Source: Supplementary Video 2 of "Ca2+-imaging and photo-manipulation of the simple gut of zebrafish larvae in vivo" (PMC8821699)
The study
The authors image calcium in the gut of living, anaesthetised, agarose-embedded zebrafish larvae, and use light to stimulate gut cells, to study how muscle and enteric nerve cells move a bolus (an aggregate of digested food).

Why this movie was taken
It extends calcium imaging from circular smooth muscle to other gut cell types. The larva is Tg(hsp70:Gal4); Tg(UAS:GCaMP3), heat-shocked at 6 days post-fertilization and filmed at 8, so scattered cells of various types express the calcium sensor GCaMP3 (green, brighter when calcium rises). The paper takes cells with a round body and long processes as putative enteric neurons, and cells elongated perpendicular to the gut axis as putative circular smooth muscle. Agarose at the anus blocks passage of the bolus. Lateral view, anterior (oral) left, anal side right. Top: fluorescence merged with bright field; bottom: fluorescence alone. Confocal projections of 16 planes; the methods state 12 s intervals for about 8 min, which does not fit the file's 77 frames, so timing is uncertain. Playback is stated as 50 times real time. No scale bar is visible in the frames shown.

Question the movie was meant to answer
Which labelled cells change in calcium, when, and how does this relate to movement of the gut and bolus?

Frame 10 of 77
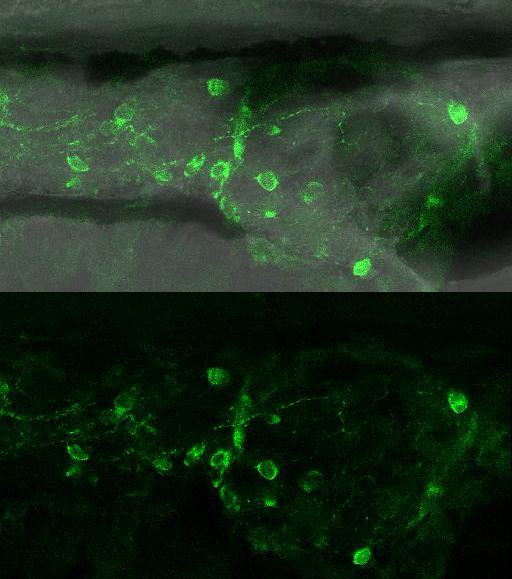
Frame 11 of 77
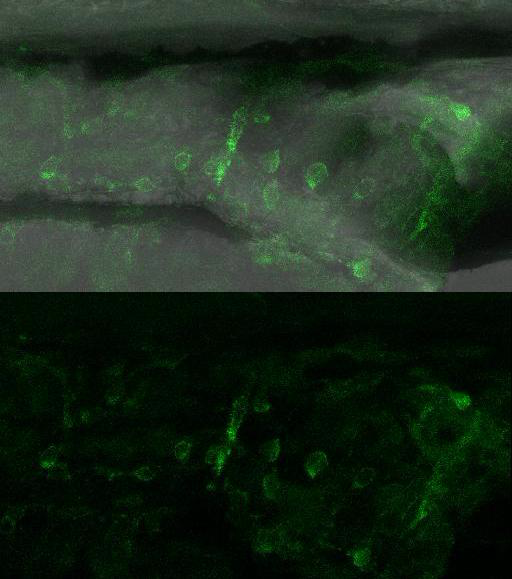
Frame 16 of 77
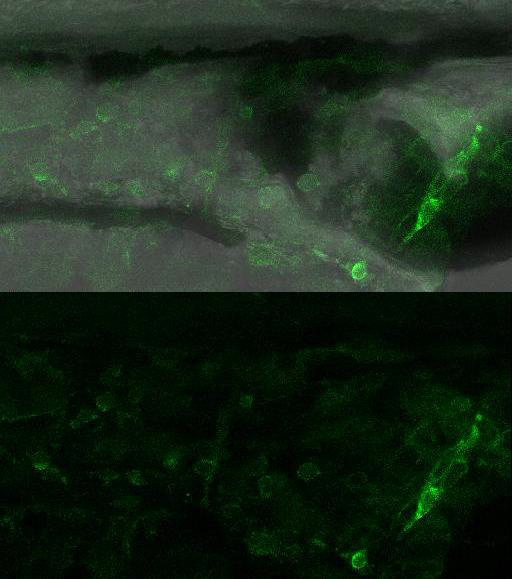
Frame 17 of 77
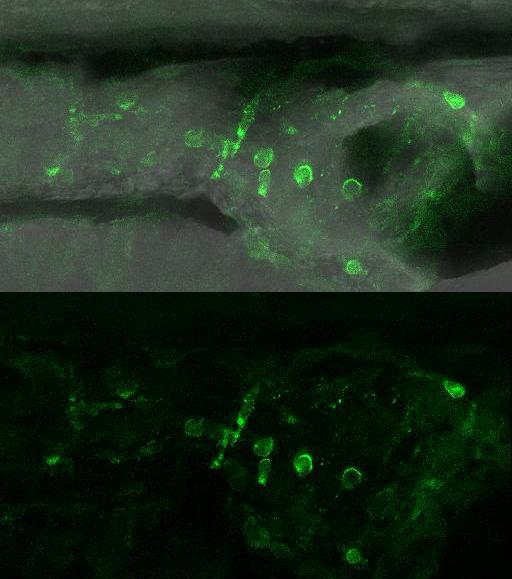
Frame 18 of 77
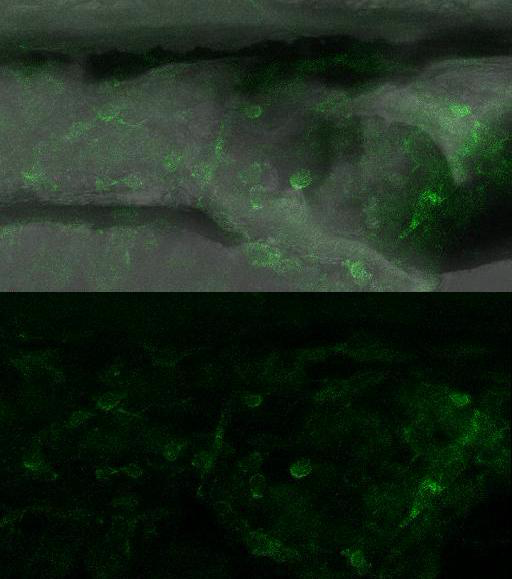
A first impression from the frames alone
One nearly stationary ventral cell is active early in every drive, as if it led the cycle. Seen: this cell is bright before movement in 16, 24 and 29 (and 39 by my notes). It flares intensely in early-moving frames 10, 45 and 55 (and 13 and 71 by notes), and is no brighter at full displacement (17, 25, 30, 40, 72). Its own position barely changes, so movement out of focus is a weaker explanation than for gut-wall cells. Inference: it could be an early enteric neuron, an extrinsic sensory or motor cell beside the vent, or a detector of strain too small to see. The background does not predict a single identifiable early cell near the blocked outlet. Its anal position is odd for a cell that leads an oral contraction, unless it reports outlet pressure to ascending pathways.

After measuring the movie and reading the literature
Cell near the vent brightens before gut squeezes
In one constipated zebrafish larva, a single round cell beside the vent raises its calcium in all nine gut squeezes, and in four of the nine while the gut shows no large movement, but slow plane-by-plane imaging means we cannot tell whether it fires before the other gut cells.

What cannot be tested comes first: whether this cell fires before the others. Each frame is a projection of 16 slices, taken about every 11.8 s by my reading of the Figure 3 stamps. Scan order and depth are not published, so two cells in one picture may be sampled many seconds apart.

What is seen concerns one cell in one larva. The anus is blocked and the hindgut squeezes nine times. A round cell at the ventral edge by the vent, with a fine process, is raised in calcium in nine of nine squeezes, and in no frame outside them at thresholds of 48 to 60 grey levels (rest 35 ± 3.4); lower thresholds admit frames 27 and 58.

In four of nine squeezes the rise is visible before large movement. In frames 16, 24, 29 and 39 the cell is about twice as bright as at rest (dF/F 0.85 to 1.29), while a dorsal anal neuron, the oral muscle band and far-oral cells are at baseline. The whole-gut motion measure stays within its null there, and reaches 0.49 to 0.82 where movement is visible. In the other five squeezes the first frame has already part-moved, with the cell at its peak; in three of these the dorsal neuron and oral band are strongly raised too.

Several results weaken a special role. The cell may shift 2-3 pixels ventrally in three of the four still frames, and the bright field one pixel, both near noise, so small strain is not excluded. Other cells also brighten before their own displacement. In frames 13, 55 and 71 this cell is already displaced while the dorsal neuron is near rest, which suggests that it is sampled later in the stack. That clue is itself imperfect: the bright field beside the cell moves the opposite way, or not at all in 71.

I therefore keep a narrow claim: calcium in this cell rises before large gut movement in the four squeezes where a still frame was caught. Lead over other cells, cause, identity and function are untested. A link to anal muscle relaxation is inconsistent.

The paper marks this cell in Figure 3c' as one of many synchronously active cells and reports no order. Early-firing enteric neurons are known in mouse colon and distal activity before a contraction arrives as well; a single anal sensory neuron is known in fly larvae. No other opened movie can test this cell. Reversing the scan order, or imaging one fast plane, would decide.

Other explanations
1. True early cell, seconds ahead of other labelled cells and oral muscle. For: 4/4 still frames with D, oral band and far-oral cells at baseline; V at peak in 71 when D is z 2.4. Against: scan order unknown; in 10, 13 and 45 (3 of 5 class B frames) D and the oral band are already strongly raised with V (D z 10-24; band z 18-20). About 0.22.
2. Detector of small strain. For: place at a blocked outlet; V shifts 2-3 px ventrally in 3 class A frames and bright field 1 px, near noise. Against: no large movement anywhere. Cannot be excluded; about 0.15.
3. Inhibitory motor neuron relaxing the anal muscle. For: muscle signal is low in drives; the paper arrests anal movement by stimulating two near-anus neurons. Against: in still frames it falls in 24 (94 to 75) and 16 (144 to 127), is level in 29 and rises in 39 (78 to 92); displacement confounds it. A function compatible with 1; about 0.1.
4. Focus, motion or display artefact. Against: V 0.85-1.29 brighter with surroundings unchanged; drive-specific at thresholds 48-60. About 0.05, because the small shift could alter V's section.
5. Non-neuronal cell: not excluded for identity.

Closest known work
Nearest: PMC11937701 (opened, passages): in mouse colon, an early subgroup of cholinergic neurons raises calcium before the local contraction, others just after. Same: neuronal calcium before movement. Differs: mouse, ex vivo, middle colon, fast imaging. Left as new: one recurrent vent-side cell in a live zebrafish raised in 9/9 drives and before gross movement in 4/9; its order relative to other cells is open.
PMC8821699 (source, opened): marks this cell as synchronously active; no lead.
PMC8355373 (opened, passages): mouse colon, synchronous inputs in distal colon long before the contraction reaches it; muscle electrical recording, no single cell.
PMC4244571 (opened, passages): fly larva, one anal mechanosensory neuron senses anus opening; insect, senses opening.
PMC10245550 (opened, passages): chick hindgut waves induce cloacal contractions; muscle stimulation.
PMC7418536 (abstract only): viscerofugal neurons fire with mouse colonic motor complexes.
Seven searches found no zebrafish report of such a cell; limited to open titles and abstracts.

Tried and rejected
Flow against frame 3 was dominated by drift, replaced by a bright-field mixing coefficient. Free tracking jumped to a dim neighbour, so template matching was used; at rest 21 of 28 frames matched well, SD 1.3-1.6 px. Automatic ROI tests in still frames gave null maxima of 0.37-0.88 dF/F (a check maps), too noisy to declare every other cell silent; only D, the oral band and far-oral cells were tested as groups. Anal muscle dimming is inconsistent. Bright-field shift at the vent is opposite in direction to V at drives, against using V's displacement as a clean clock. The chance figure in a check was chosen after seeing the data and is not used. A shift measurement failed on a library option in a check and was rerun in a check.

